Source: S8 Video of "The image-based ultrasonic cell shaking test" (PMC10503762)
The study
The authors develop a method to load cultured cells at ultrasonic frequency. Human osteosarcoma MG-63 cells are grown on a transparent acrylic (PMMA) strip glued at one end to a 20 kHz sonotrode, and filmed through a microscope with an ultra-high-speed camera.

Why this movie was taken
It is one of several recordings of cells next to a scratch cut into the PMMA. The scratch gives optical contrast and serves as a reference point for the motion of the substrate. In the companion S1 Video the paper places the scratch on the right and the cells on the left; this view looks alike. Transmitted pulsed laser light, 40x, no fluorescent label; phase contrast is the listed set-up. Stated settings: 20% sonotrode power, 500,000 frames per second, 128 images over 256 µs, about 0.8 µm per pixel. This file has 60 frames, and how they map onto the 128 is not stated. No clock or scale bar. Faint stationary rings, where seen, are laser interference at the sensor cover.

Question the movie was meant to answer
During vibration, how does the motion of the cells, and of different parts of them, compare with that of the scratched substrate?

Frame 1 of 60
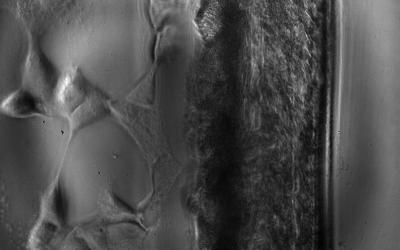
MG-63 cells, an osteoblast-like osteosarcoma line, are attached to the PMMA and joined into a loose network beside the scratch. From other work, such cells grip adsorbed matrix proteins through integrin adhesions, and actomyosin pulls against those anchors. The outlines fit this: edges curve inward between attachment points, drawn-out processes run from body to body, and bare plastic remains between them. The thickest cell bodies give the strongest bright-and-dark relief, while thin, faint sheets spread toward the scratch margin, where the debris-like roughness of the cut makes cell edges hard to follow.

The experiment asks how faithfully this soft, anchored material follows its substrate at 20 kHz. One cycle lasts 50 µs, so the whole 256 µs recording covers about five cycles, far too short for crawling or cytoskeletal remodelling. Any motion should therefore be passive: adhesions carry the substrate's movement into the cell, while elasticity, viscosity and inertia of the cell and medium may make parts lag. Thin, well-anchored sheets will probably track the scratch most closely; tall bodies and suspended processes, if any are unattached, have more freedom.

At this moment the cells are spread and connected, with no obvious blebbing or detachment. A single frame cannot reveal the vibration phase or any strain.

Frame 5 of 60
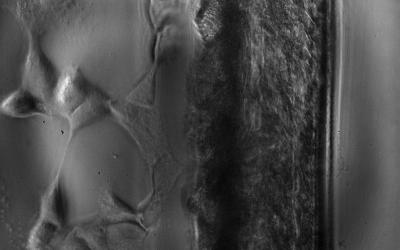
The PMMA turns around under the MG-63 network near frame 3, and a thin bridge between two cells does not turn with it. Cells and scratch margin drift back by about 0.2 µm, stop and start the other way, staying within 0.3 µm of where they began. The bridge, a strand from the dark-centred cell at the far side of the network to the tall central body, carries on in the old direction by up to about 1 µm. It is probably unattached to the plastic for part of its length, so viscous drag and its own compliance let it fall behind. The tall body, its junctions and the long process below keep their shape, as expected if adhesions hold them to the plastic.

Sister recordings carry a clock of 2 µs per frame, which would make this interval 8 µs, about a sixth of a cycle around a turning point. The dark flank of the central cell deepens slightly, but the shading over bare plastic also shifts, so I would not read that as deformation.

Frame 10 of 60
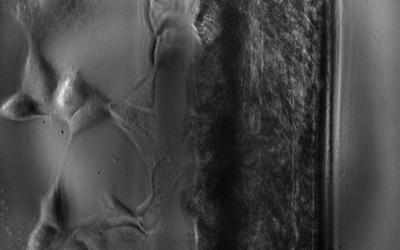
The PMMA now carries the MG-63 network along the scratch, and the thin bridge falls further behind. Cell borders, the tall central body, the long process and the scratch margin shift together by about 2.7 µm, speeding up towards mid-stroke, while dark specks on the optics stay fixed. The tall body keeps its place over its thin neighbours to within about 0.2 µm, so its adhesions pass the motion on almost without loss.

The bridge loses a further 1 to 1.4 µm on the substrate over these frames. Its edge, which first curved towards the long process, is drawn nearly straight. Lag that grows with speed points to viscous resistance more than to a tether giving way, and the strand's ends stay joined.

The medium probably explains some of the contrast between parts. At 20 kHz, a moving surface drags water with it over only about 4 µm. Thin sheets should lie largely inside that layer, whereas a strand raised above the plastic would meet slower fluid.

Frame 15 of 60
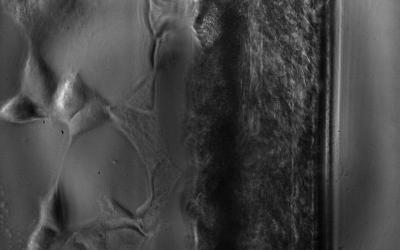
The PMMA slows and reaches the end of its outward stroke with the MG-63 network on board, and the lagging bridge starts to catch up. Cell junctions, the long process and scratch debris advance together by about 1.8 µm, in shrinking steps that almost vanish at frame 15. The bridge regains roughly 0.6 µm of the distance it had lost, yet is still behind when the substrate stops. That is what a viscously loaded strand should do: its lag follows speed and relaxes as the drive slows.

The central body keeps its place over its neighbours and the long process stays straight, so most of the network is translated more than stretched.

Mild translation does not mean mild load. At mid-stroke the strip moves at about 0.3 m/s, and water sheared within a few micrometres of the surface should exert stresses of the order of 100 Pa, reversing every cycle. Most of the cells probably resist this viscoelastically, with a crowded cytoplasm and cortex too stiff at 20 kHz to deform visibly.

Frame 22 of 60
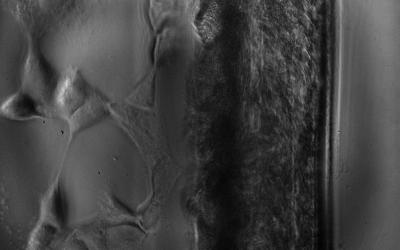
The PMMA turns and brings the MG-63 network back along the scratch. Cells and scratch margin barely move for the first frame, then pick up pace and end about 2.7 µm from where they were. The bridge continues outward as the substrate reverses and gains 1 to 1.8 µm on it, so its edge changes from nearly straight to curved again. The same strand therefore trails in both directions, which fits a lag and not a one-way loss of attachment.

The turn tests a different force from the mid-stroke shear: acceleration peaks there, near 4,000 g. For a body about 10 µm tall, its inertia would load the base with a few hundred pascals. Focal adhesions in other work sustain stresses of kilopascals, so it is plausible that they hold. The tall body shows no overshoot, its junctions stay closed and the long process stays straight. Its highlight dims by several percent, but shading sweeps over bare plastic by as much or more, so this need not be tilt.

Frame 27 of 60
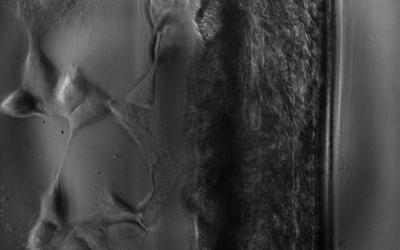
The MG-63 network completes the return stroke with its substrate and slows towards the next turn. Cell junctions, thin sheets and scratch margin shift together by roughly 2 µm, most of it early. The two parts of the return add up to almost 5 µm, matching the outward travel, so no net slip of cells over plastic is resolved.

The parts of the network differ in how closely they follow. The tall body, thin sheets and long process keep time with the scratch to within about 0.5 µs. The dark-centred cell beside the bridge is about 1 to 2 µs late, and its bridge later still, by several microseconds. The bridge is now at the end of its swing relative to the plastic and begins to drop back as the strip slows.

Two timescales probably help the well-anchored parts. Integrin bonds typically last far longer than one stroke. In HeLa cells the poroelastic diffusion constant is near 28 µm²/s [PMC13008352], so cytosol would need tens of milliseconds to seep through a micrometre of mesh. Mesh and fluid should move as one.

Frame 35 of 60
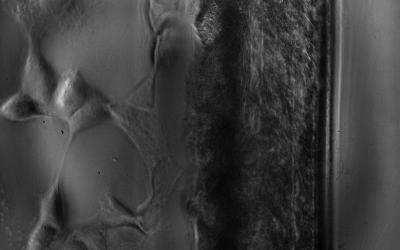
The PMMA turns near frame 28 and carries the MG-63 network into a second outward stroke. Cells and scratch debris barely move for the first frame or two, then shift together by roughly 3 µm and are at full speed at frame 35. This turn comes 12 to 13 frames after the previous one, a 25 µs half-cycle. The bridge again falls behind, by 1.4 to 1.8 µm, and its edge is pulled from curved to nearly straight as on the first outward stroke. A deformation that repeats with the cycle is probably reversible and viscoelastic.

The tall body stays above its neighbours, its junctions remain closed and the long process still runs straight. Stiffening at high frequency probably contributes: the cortex of rounded HeLa cells stiffens as a power law through 1 to 40 kHz [PMC8131594]. At a modulus near 10 kPa, a shear wave would climb a 10 µm body in about 3 µs. Signalling is unlikely this early, since Piezo1 currents take about 3 to 5 ms to peak [PMC11734767].

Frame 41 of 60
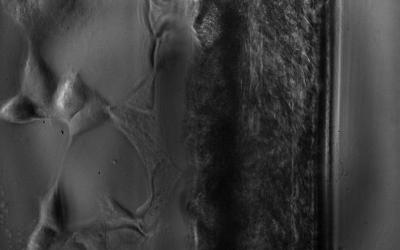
The MG-63 network finishes its second outward stroke and turns at frame 40, with the substrate only just starting back at frame 41. Cell junctions, the tall body and scratch debris move on together by about 1.8 µm, most of it early. Successive strokes each cover nearly 5 µm and show no measurable creep of cells along the plastic. The bridge regains roughly 0.5 to 0.8 µm on the slowing substrate, as at the end of the first outward stroke.

Sound at 20 kHz has a wavelength of roughly 10 cm in PMMA, so a strip vibrating purely lengthwise would strain by only about 0.01%. The stroke here is about a tenth shorter at one end of the field than at the other, in both scratch and cells, an apparent strain near 0.2%. The strip also moves sideways by up to about 1 µm. It may therefore be bending, although optical distortion could contribute, so substrate stretch cannot be dismissed. Translation is still far larger than stretch, and no cavitation bubble is evident beside the cells.

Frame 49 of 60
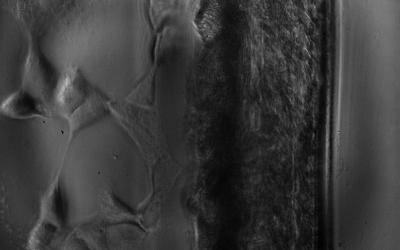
The MG-63 network rides the PMMA back along the scratch in its second return stroke, slowly at first after the turn at frame 40. Cells and scratch debris end about 3.7 µm away, while the specks beside the bridge stay fixed. The second cycle repeats the first in timing and distance, 25 frames or 50 µs later.

The bridge again follows late. It gains about 1 to 1.7 µm relative to the returning plastic and curves as it did on the first return, so two cycles have not visibly changed its response. The other junctions remain closed and the long process straight. Any damage would probably need many more cycles, with stressed bonds failing faster than they re-form.

The tall body's highlight dims again by several percent, as on the first return. That recurrence rules against random laser flicker. However, the shading over bare plastic also swings with a 50 µs period, so the dimming can come from an optical path moving with the drive and need not mean that the body rocks.

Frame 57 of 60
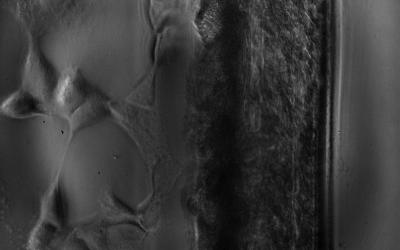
The PMMA completes its second return, turns near frame 53 and is already well into a third outward stroke by frame 57, taking the MG-63 network with it. Cells and scratch margin move on by about 1 µm to the turn and then come back by about 1.2 µm, so frame 57 almost matches the position at frame 49 but with the motion reversed. The turn falls half a cycle after the one at frame 40.

The bridge separates the two moments. At nearly the same substrate position, it lies 1.4 to 2 µm further back relative to the plastic at frame 57 than at frame 49. Its shape therefore depends on the direction of travel as well as position, the signature of a viscous lag.

Two full cycles leave the junctions closed and the long process straight, but tens of microseconds cannot show fatigue or signalling.

The tall body's highlight is brighter again at this position. Because the shading over bare plastic also follows the cycle, an oscillating optical path explains this better than rocking of the cell.

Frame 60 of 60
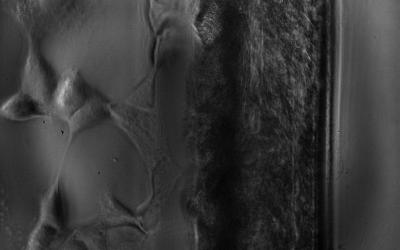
The MG-63 network is carried through the fastest part of its third outward stroke. Cell junctions, the tall body and the scratch margin move on together by about 1.8 µm in three frames, near 0.3 m/s, while the optical specks stay fixed. The bridge trails further, by about 0.5 µm, and its edge is drawn nearly straight as at mid-stroke before. The movie ends before this stroke is complete, after about 2.4 cycles.

The tall body was a likely place for lag, since it probably holds the nucleus, which is stiffer and slightly denser than cytoplasm in most cells. It still moves in step with the thin sheets, so its cytoskeletal links to the base probably hold. The part that lags is the thin, probably suspended connection, together with the edge of the cell it leaves. Attachment may therefore matter more than height in deciding how faithfully a part follows the plastic. No permanent distortion is evident, but vertical motion remains untested, as do any biochemical responses that might follow.

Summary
MG-63 cells grip adsorbed matrix proteins through integrin adhesions, which, helped by water dragged near the surface, probably pass the 20 kHz motion of the PMMA into cytoplasm too stiff at this frequency to deform much. At 2 µs per frame, the clock of sister recordings, the fitted frequency is 20.0 kHz. The substrate turned near frame 3, then moved about 4.8 µm along the scratch until about 28 µs (frame 15). It returned by about 53 µs (frame 28), went out again by about 78 µs (frame 40), came back by about 104 µs (frame 53) and was in mid-stroke when the file ended at 118 µs. The tall body, thin sheets and long process followed it closely. A thin bridge between the dark-centred outer cell and the tall body did not: it trailed the plastic on each stroke, flexing between a nearly straight and a curved edge, and its response repeated each cycle. Most of the network therefore behaved as material carried by its anchors, with a viscous lag in one part that is probably suspended. Shear by the medium and inertia probably dominate the load, though bending of the strip may add stretch. This is too brief to test remodelling, signalling or fatigue.

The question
Largely answered for motion in the image plane. The tall body, thin sheets and long process match the scratch in stroke to within about a tenth and in timing to within about 0.5 µs. The outer dark-centred cell is about 1 to 2 µs late, out of step by up to roughly 0.5 µm. Along its bridge the lag rises from about 3 µs to about 10 µs towards the middle, while the stroke falls to about half, leaving the strand up to roughly 2 µm out of step. Compare the bridge in frames 10 and 35 (outward, trailing) with frames 23 and 48 (returning). A simulated rigid network under the same changing light shows no such lag. Two sister recordings show that cell bodies beside a scratch can lag 3 to 7 µs, so the close following here is not just poor sensitivity. Vertical motion, and whether the bridge is truly off the plastic, remain untested.

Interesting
1. The long process loses contrast around and just after each outward turn (frames 15 to 21 and 40 to 46) and regains it near the inner turns, so contrast follows vibration phase. The cells or strip could be moving vertically, but shading over bare plastic also cycles, so my confidence in a cell effect is low. The whole image also fades steadily by about a quarter. Cell-free strips with embedded beads, imaged at several focal heights, would separate cell motion from optics.

2. The long process stays straight while the bridge flexes, although both are thin. Close attachment or contractile pretension may hold the process, and a slack or raised bridge would be free to lag. Confidence is moderate that they differ, low on the cause. Image adhesions and height of each strand, compare blebbistatin-treated cells, or cut a process with a laser and measure recoil.

3. A cell edge near the scratch runs roughly parallel to it, while other sheets approach the margin. The groove or its rim may guide spreading, but with one field confidence is low. Measure edge and actin orientation against distance from scratches in unshaken cultures.

